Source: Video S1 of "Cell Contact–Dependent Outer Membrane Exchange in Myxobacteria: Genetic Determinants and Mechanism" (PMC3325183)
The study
The authors work with the gliding soil bacterium Myxococcus xanthus, whose cells can pass outer membrane lipoproteins to one another. They study two genes, traA and traB, and mix strains with and without them to test effects on transfer, swarming and development. M. xanthus has two gliding systems, A (adventurous) and S (social, powered by type IV pili).

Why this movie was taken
To follow cell movements in a mixed colony. A nonmotile strain (A−S−, DK8601) and a strain with only A-motility (A+S−, DK8615) were mixed 1:1; both are Tra+ (traA and traB intact). The mixture was spotted on a ½ CTT agar pad with 3 mM CaCl2 and kept at 33°C for 48 h before filming. Single panel, phase contrast, 20× objective, no fluorescent marker, so the two strains are not told apart by colour. One picture every 30 s for 21 min; no printed clock or scale bar. Companion movies show mixtures in which one strain is Tra−.

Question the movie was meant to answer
After two days together, how do the cells in this mixture behave, singly and in groups?

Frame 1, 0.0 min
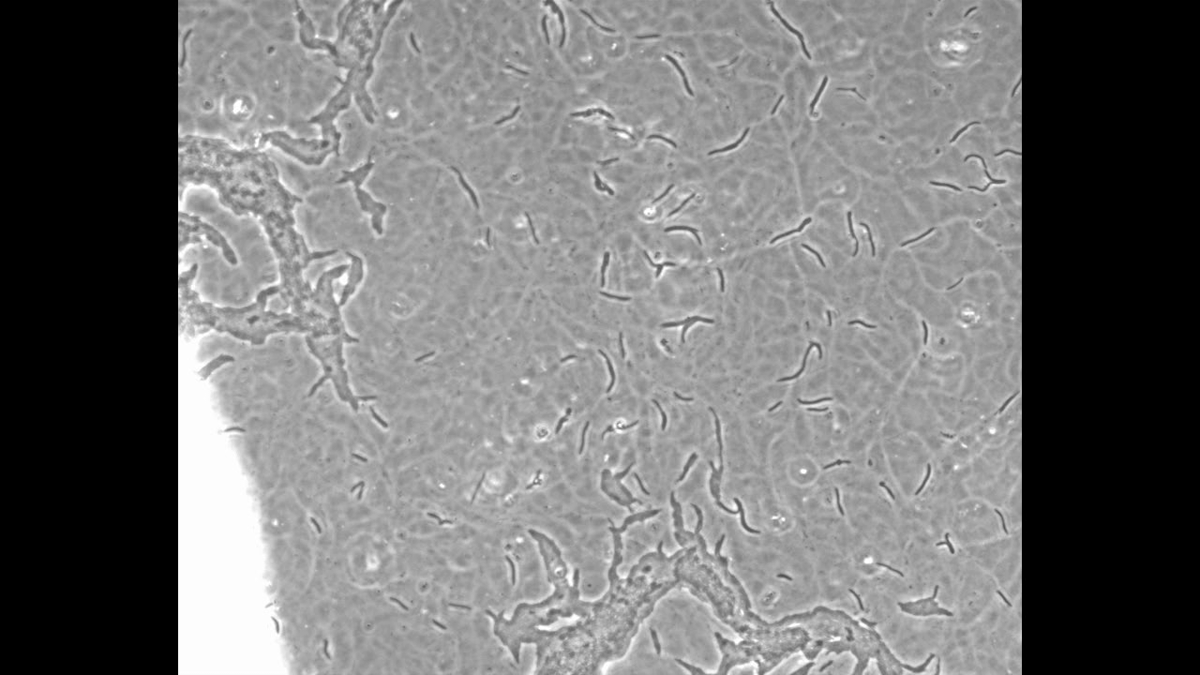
This is a contact-dependent bacterial community on agar: *Myxococcus xanthus* rods, half carrying a working A-motility engine and half with neither gliding system. In A-motility, as known from other work, trans-envelope Agl–Glt complexes couple to the surface at focal adhesions, pushing the cell along its long axis without pili. Cells leave slime trails that others tend to follow, and reverse by switching their leading pole. Neither strain has S-motility, so pilus-driven group movement should be absent. Both strains carry TraA and TraB, so touching cells should be able to exchange outer membrane lipoproteins and lipids. The movie asks how mixed cells behave after 48 h of such contact, and whether the A-motile cells still glide.

The population has already spread into two arrangements: scattered single rods and small end-to-end or side-by-side groups, and dense, branching rafts with finger-like projections. Fine, phase-bright tracks cross the agar between them, and some cells lie along these lines; they are probably slime trails, recording earlier gliding. Many rods are gently curved, and one is hooked, consistent with flexible cells following bent paths. One frame cannot show who is moving now, and shape does not identify strain: an isolated cell could be motile, stalled or simply left behind.

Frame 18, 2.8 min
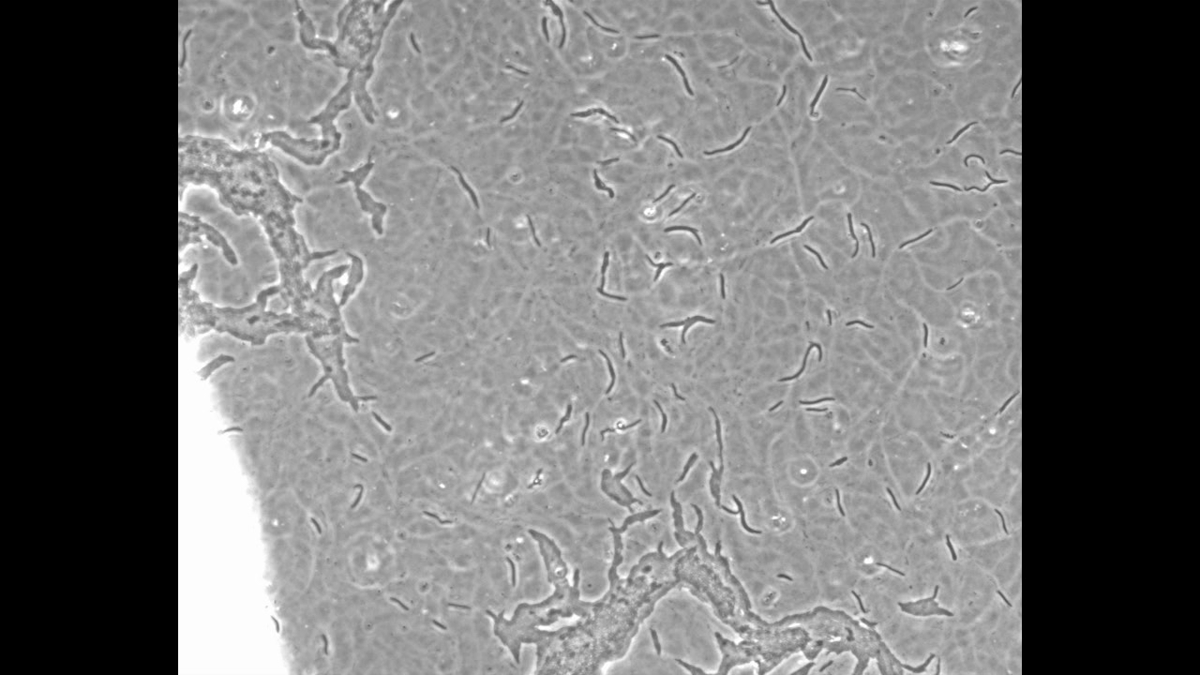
Some cells are gliding, but slowly: over nearly three minutes the movers advance only a fraction of a cell length, mostly along their long axis, while many neighbours and the raft outlines stay almost fixed. Local, axial displacement of some cells but not others fits active A-motility rather than drift of the pad.

Contacts change as they creep. Near the centre, one rod closes the gap to its neighbour's end, forming an L. Toward the lower right, a branched cluster resolves into a nearly straight rod or aligned group, and a small pair near the agar-free edge lines up into a single hooked shape. In the chain at upper right, a curved cell separates from its partners and curls more tightly. Side-by-side alignment probably comes from rod-shaped cells sliding along one another, and such contacts could permit Tra-dependent exchange, which is invisible here.

Still cells need not be the nonmotile strain; A-motile cells may be paused, stuck or held by neighbours.

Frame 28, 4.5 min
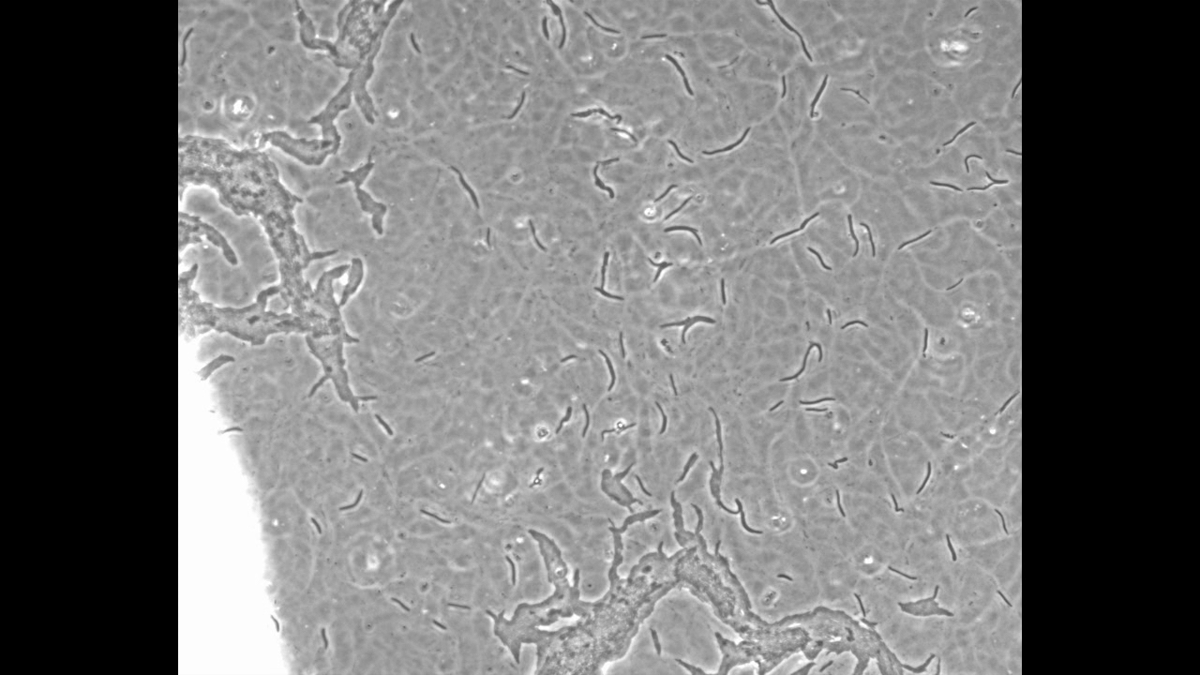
Isolated rods are still gliding by what is probably A-motility, since S-motility is absent from both strains. They advance along their own axes in different directions, which argues against pad drift. The clearest mover is the hooked rod near the agar-free edge: its lower end leads and swings outward while its curled rear end is drawn straight, so it advances about a third of its length in two minutes. That fits a flexible rod whose motors push the body forward behind a leading pole, but the pace is slow: roughly 0.15 body lengths per minute, against about 0.4 for a typical 5 µm cell gliding at 2 µm per minute in other work (PMC10803039).

Contacts also keep changing. The foot of the central L slides across its partner's end, making a T. Such meetings are where Tra-dependent exchange could occur, although nothing here reports it.

The rafts and their fingers barely change, so on this timescale displacement is mostly by single cells and small groups. Cells inside the rafts could still be moving unresolved.

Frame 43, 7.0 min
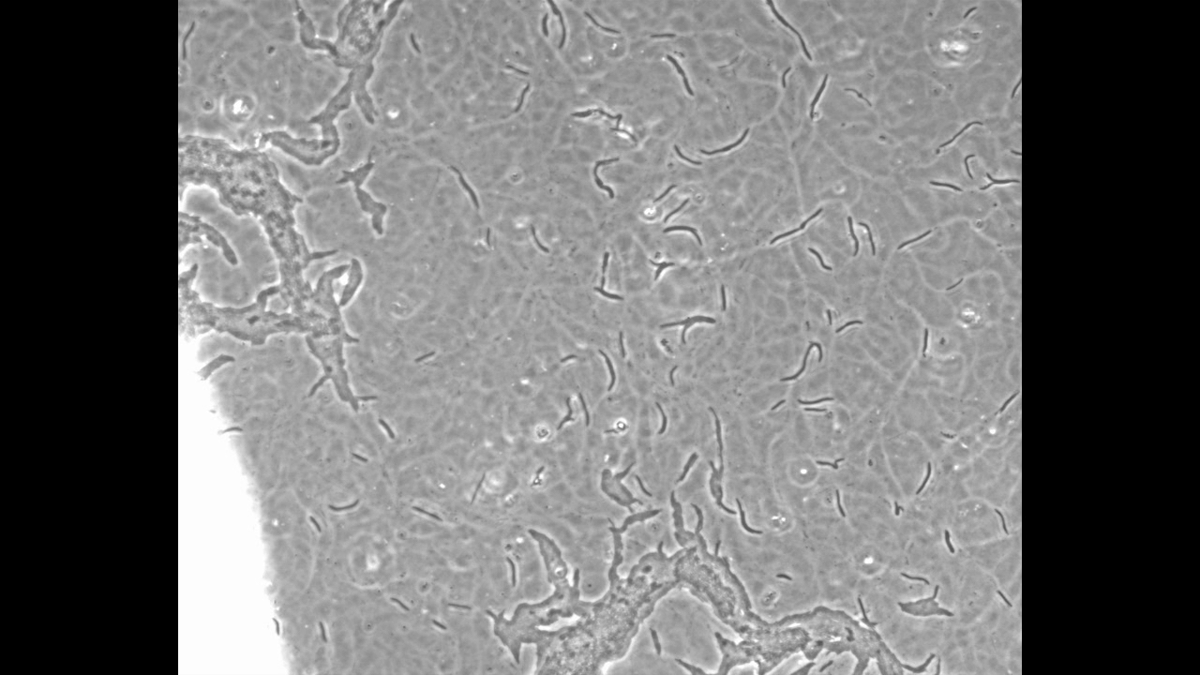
Individual cells keep gliding slowly, and the movement now both breaks contacts and makes them. In the chain beside the lower raft, the curved linking cell draws back toward the group behind it, so its end contact with the terminal rod, held for most of the interval, is lost by the end while that rod itself barely moves. Near the upper right edge, a cell in the three-armed group slides outward past the others, so one arm shortens while the opposite one lengthens. A rod in the upper centre moves lengthwise toward a long neighbour. These displacements fit A-motility pushing cells along their axes, with adhesion between cells perhaps delaying separation; a nonmotile cell could also be dragged by a motile partner.

Bending accompanies movement: the hooked rod near the agar-free edge keeps advancing and straightening, whereas others become more curved, perhaps where one part is held or the leading end turns.

The central T persists, and lasting contacts of this kind would give more time for any Tra-dependent exchange. The rafts and many isolated rods hardly change.

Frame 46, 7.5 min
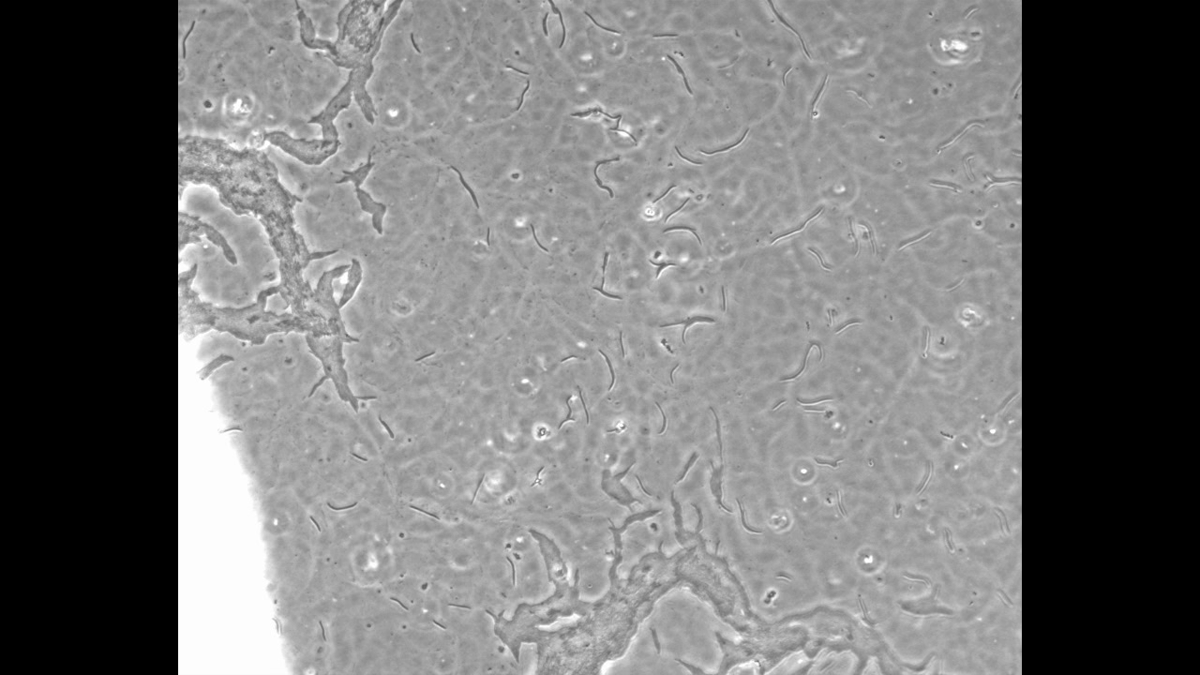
Over these 30 seconds the community hardly rearranges. The bent rod near the agar-free edge and the longer rod beside it creep on by about a tenth of a body length; most other isolated rods hold their positions and curvature, the central T stays joined, and the rafts and their side branches keep their outlines, so no new gliding run, separation or cell-cell meeting can be claimed. This fits slow A-motility: a mover would cover only a small fraction of a cell length in this time, and paused or nonmotile cells none.

Most rods look thinner or paler at the end, especially far from the rafts, and the trails between them fade. This happens abruptly across the field while cells stay in place, so it is a focus shift, not lysis, shrinkage or loss of slime.

The lasting contacts leave neighbours opportunity for TraA/TraB-dependent exchange, but half a minute of near stillness cannot separate nonmotile cells from A-motile cells that are paused or held.

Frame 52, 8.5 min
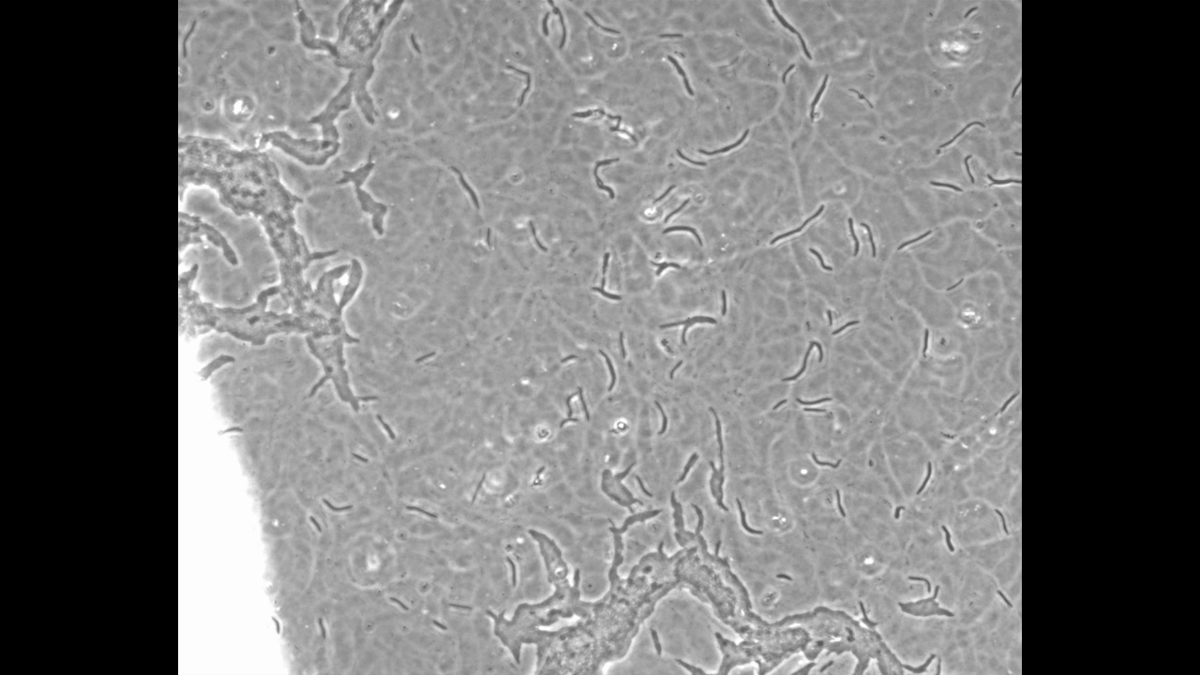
A few cells keep gliding through this minute, while the record of earlier gliding comes back into view. Beside the lower raft, the curved cell that left its end contact continues to draw back into the group behind it, widening the gap. At lower right, a rod turns its leading end down toward the branched cluster, and the bent rod near the agar-free edge creeps on by about a tenth of its length. Left of centre, two short rods part, and one of them now meets the leading end of a long rod gliding up beside it, so one TraA/TraB-competent contact is exchanged for another. The central T stays joined, and the rafts hold their outlines.

Cell bodies and tracks sharpen together late in the interval, so that change is refocusing. It supports the earlier reading that the fading was optical and that neither cells nor slime had been lost.

The tracks form a branching, crossing network far more extensive than the current movement. If they are slime trails, they probably record many earlier passages, from a more active period or simply slow gliding accumulated over 48 h. Right of centre, two cells lie end to end along one track, and the upper one advances slightly along it, which fits trail-following.

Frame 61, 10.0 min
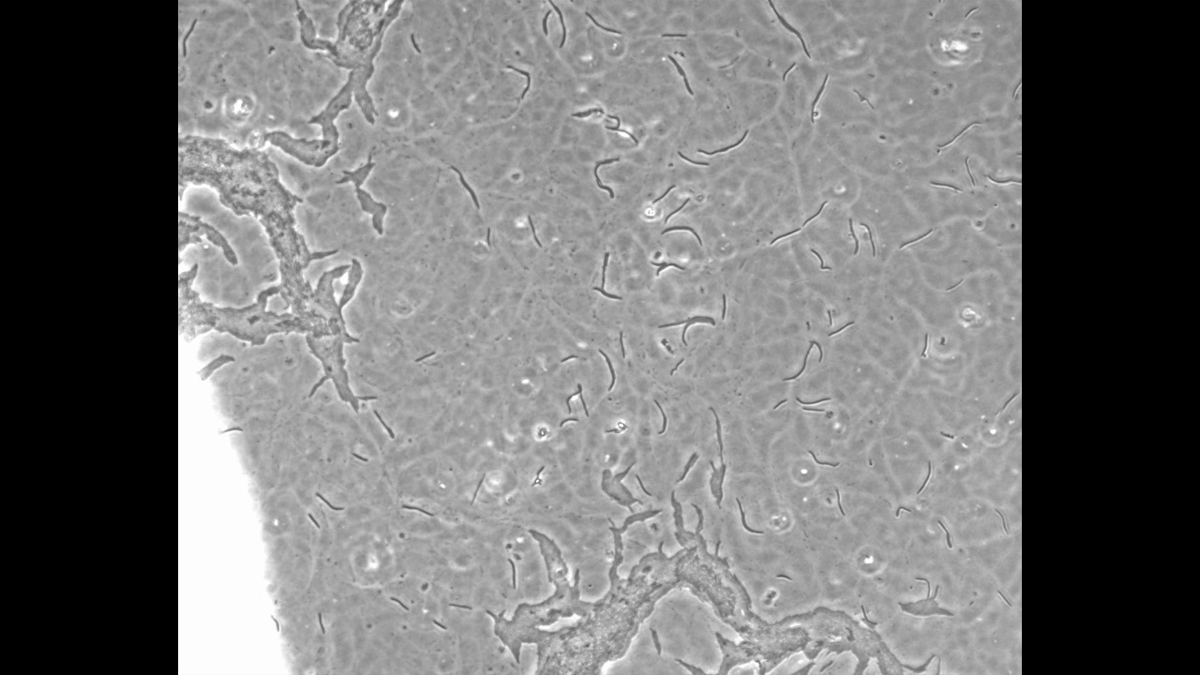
A few cells still glide by what is probably A-motility, while the raft bodies and most rods hold still. Near the agar-free edge, a bent rod creeps steadily along its long axis toward the upper left, but its neighbour travels far less, which again argues against drift. Below the left raft's finger, a rod's near end advances toward the fingertip while its far end barely moves, so it straightens or, more likely, overlapping cells slide apart.

Contacts are also remodelled. At lower right, a hooked rod follows its own bend until one end meets the branched cluster, a possible site for TraA/TraB exchange. Beside the lower raft, the curved cell that left its end contact has drawn fully alongside its group, exchanging an end contact for a side contact. Right of centre, a gap begins to open in the end-to-end pair: the upper cell's far end has advanced along the line while the lower cell stayed put, so the upper cell is probably leaving.

The thinner outlines at the end are a focus change, so I do not read them as cell shrinkage.

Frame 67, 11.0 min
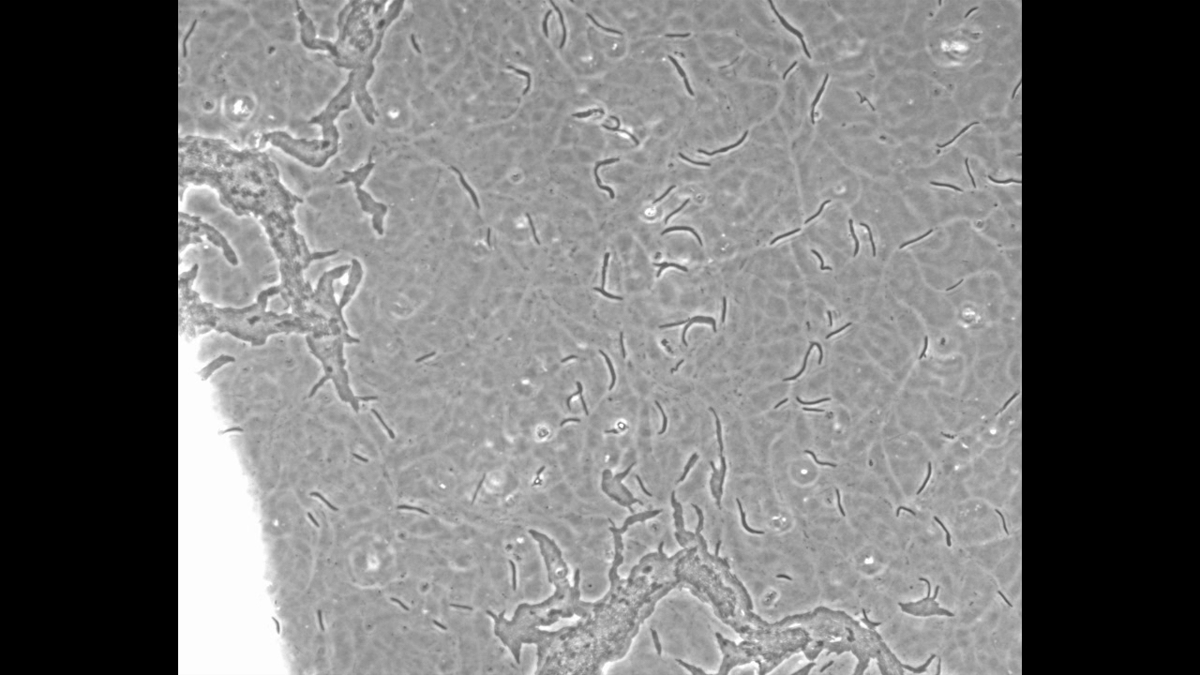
A few cells keep gliding along their own axes while the rafts stay fixed. The upper cell of the end-to-end pair right of centre has crept on along the shared line, and a clear gap now separates it from its stationary partner. This confirms that two cells were there and that the upper one was leaving. End contacts can therefore be given up by one cell's movement, closing any TraA/TraB exchange at that site.

Near the agar-free edge, the bent rod continues toward the upper left in small, successive steps while its short neighbour hardly moves. A longer rod to its right also slides lengthwise, leftward, so at least two single cells are making sustained runs without obvious reversal. Steady, independent progress fits A-motility, though one minute is too short to judge reversal frequency.

The rod below the raft finger advances only slightly, and the central T remains joined. Thicker outlines reflect refocusing, not growth.

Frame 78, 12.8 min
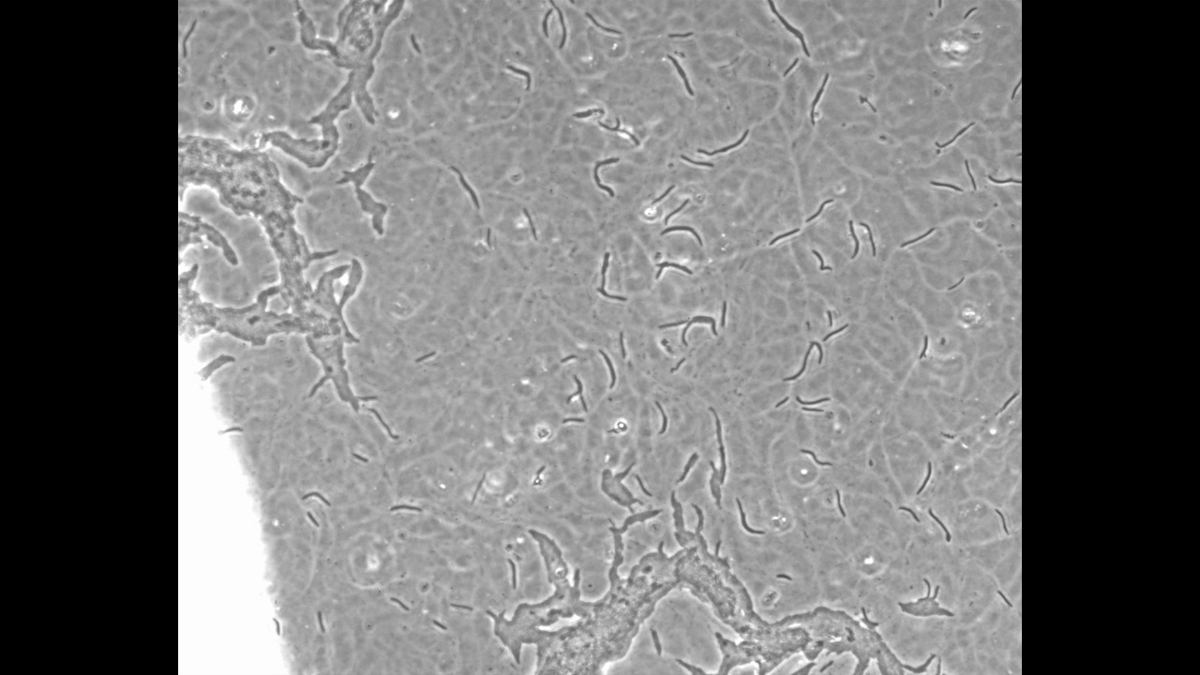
A-motile cells continue to creep past largely fixed rafts, and gliding is now reshaping contacts as well as breaking them. The central T shifts back to an L as the crossing rod slides lengthwise until its end lies at its partner's foot. Since it earlier slid the other way across that same end, it has probably reversed polarity, though a pull from its partner is possible. The pair stays joined, so its TraA/TraB contact could persist while its geometry changes. Right of centre, the upper cell of the parted pair stops moving away at about 12 min and starts back down the shared line, a second probable reversal.

Near the agar-free edge, the bent rod still heads the same way but curls as its front end turns, while the longer rod continues leftward. At lower right, a hooked rod unwinds around its bend while its neighbour's upper end extends and its lower end barely moves, so their ends draw nearer. Flexible cells with one end held or dragging would behave this way.

The rod below the raft finger lengthens at both ends and thins, favouring my earlier guess of two overlapping cells sliding apart.

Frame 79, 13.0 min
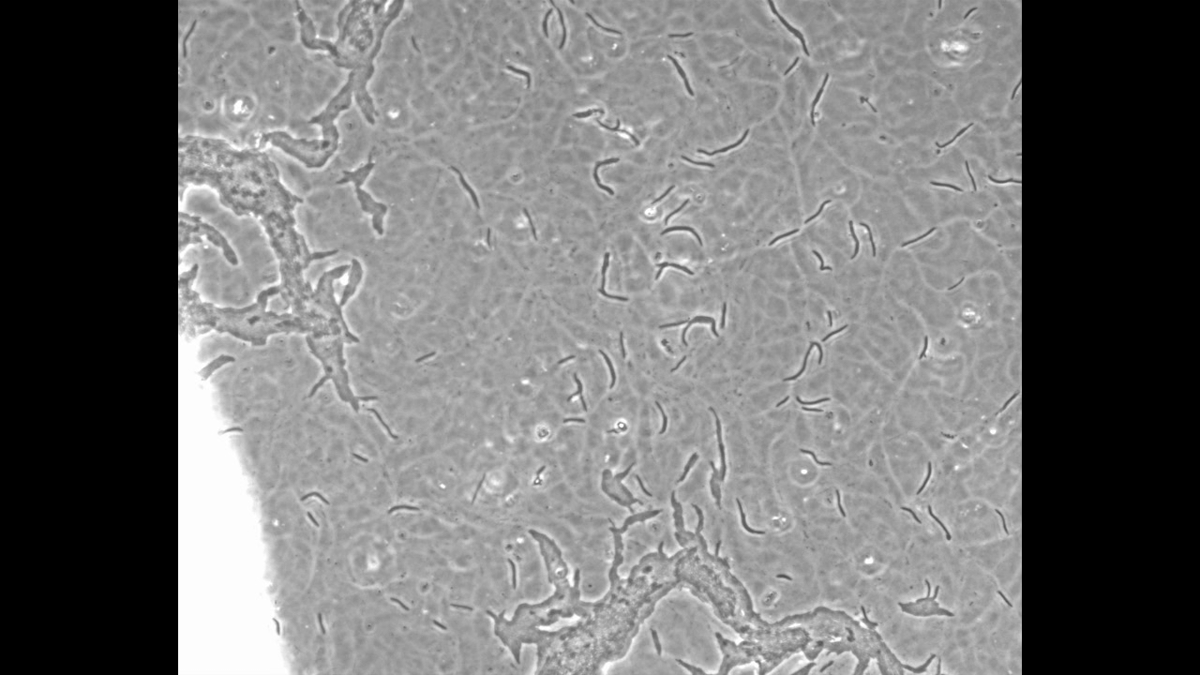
The longer rod near the agar-free edge keeps gliding leftward, and its leading end now steers: that end dips while the rear is drawn forward by a similar small distance, so the once nearly straight cell becomes an arch. Movement at both ends argues for whole-cell propulsion rather than bending alone, and probably reflects A-motility driving a flexible body whose front sets the path. What turns the front, perhaps a slime trail or unevenness in the agar, is not resolved.

Its bent neighbour advances only slightly, its front continuing to curl, while the adjacent short rod stays put. Neither mover reverses.

The rod below the raft finger shows no clear further extension, so this interval adds nothing to the idea of two sliding cells. The central L stays joined and the rafts remain fixed, leaving those contacts available for TraA/TraB exchange.

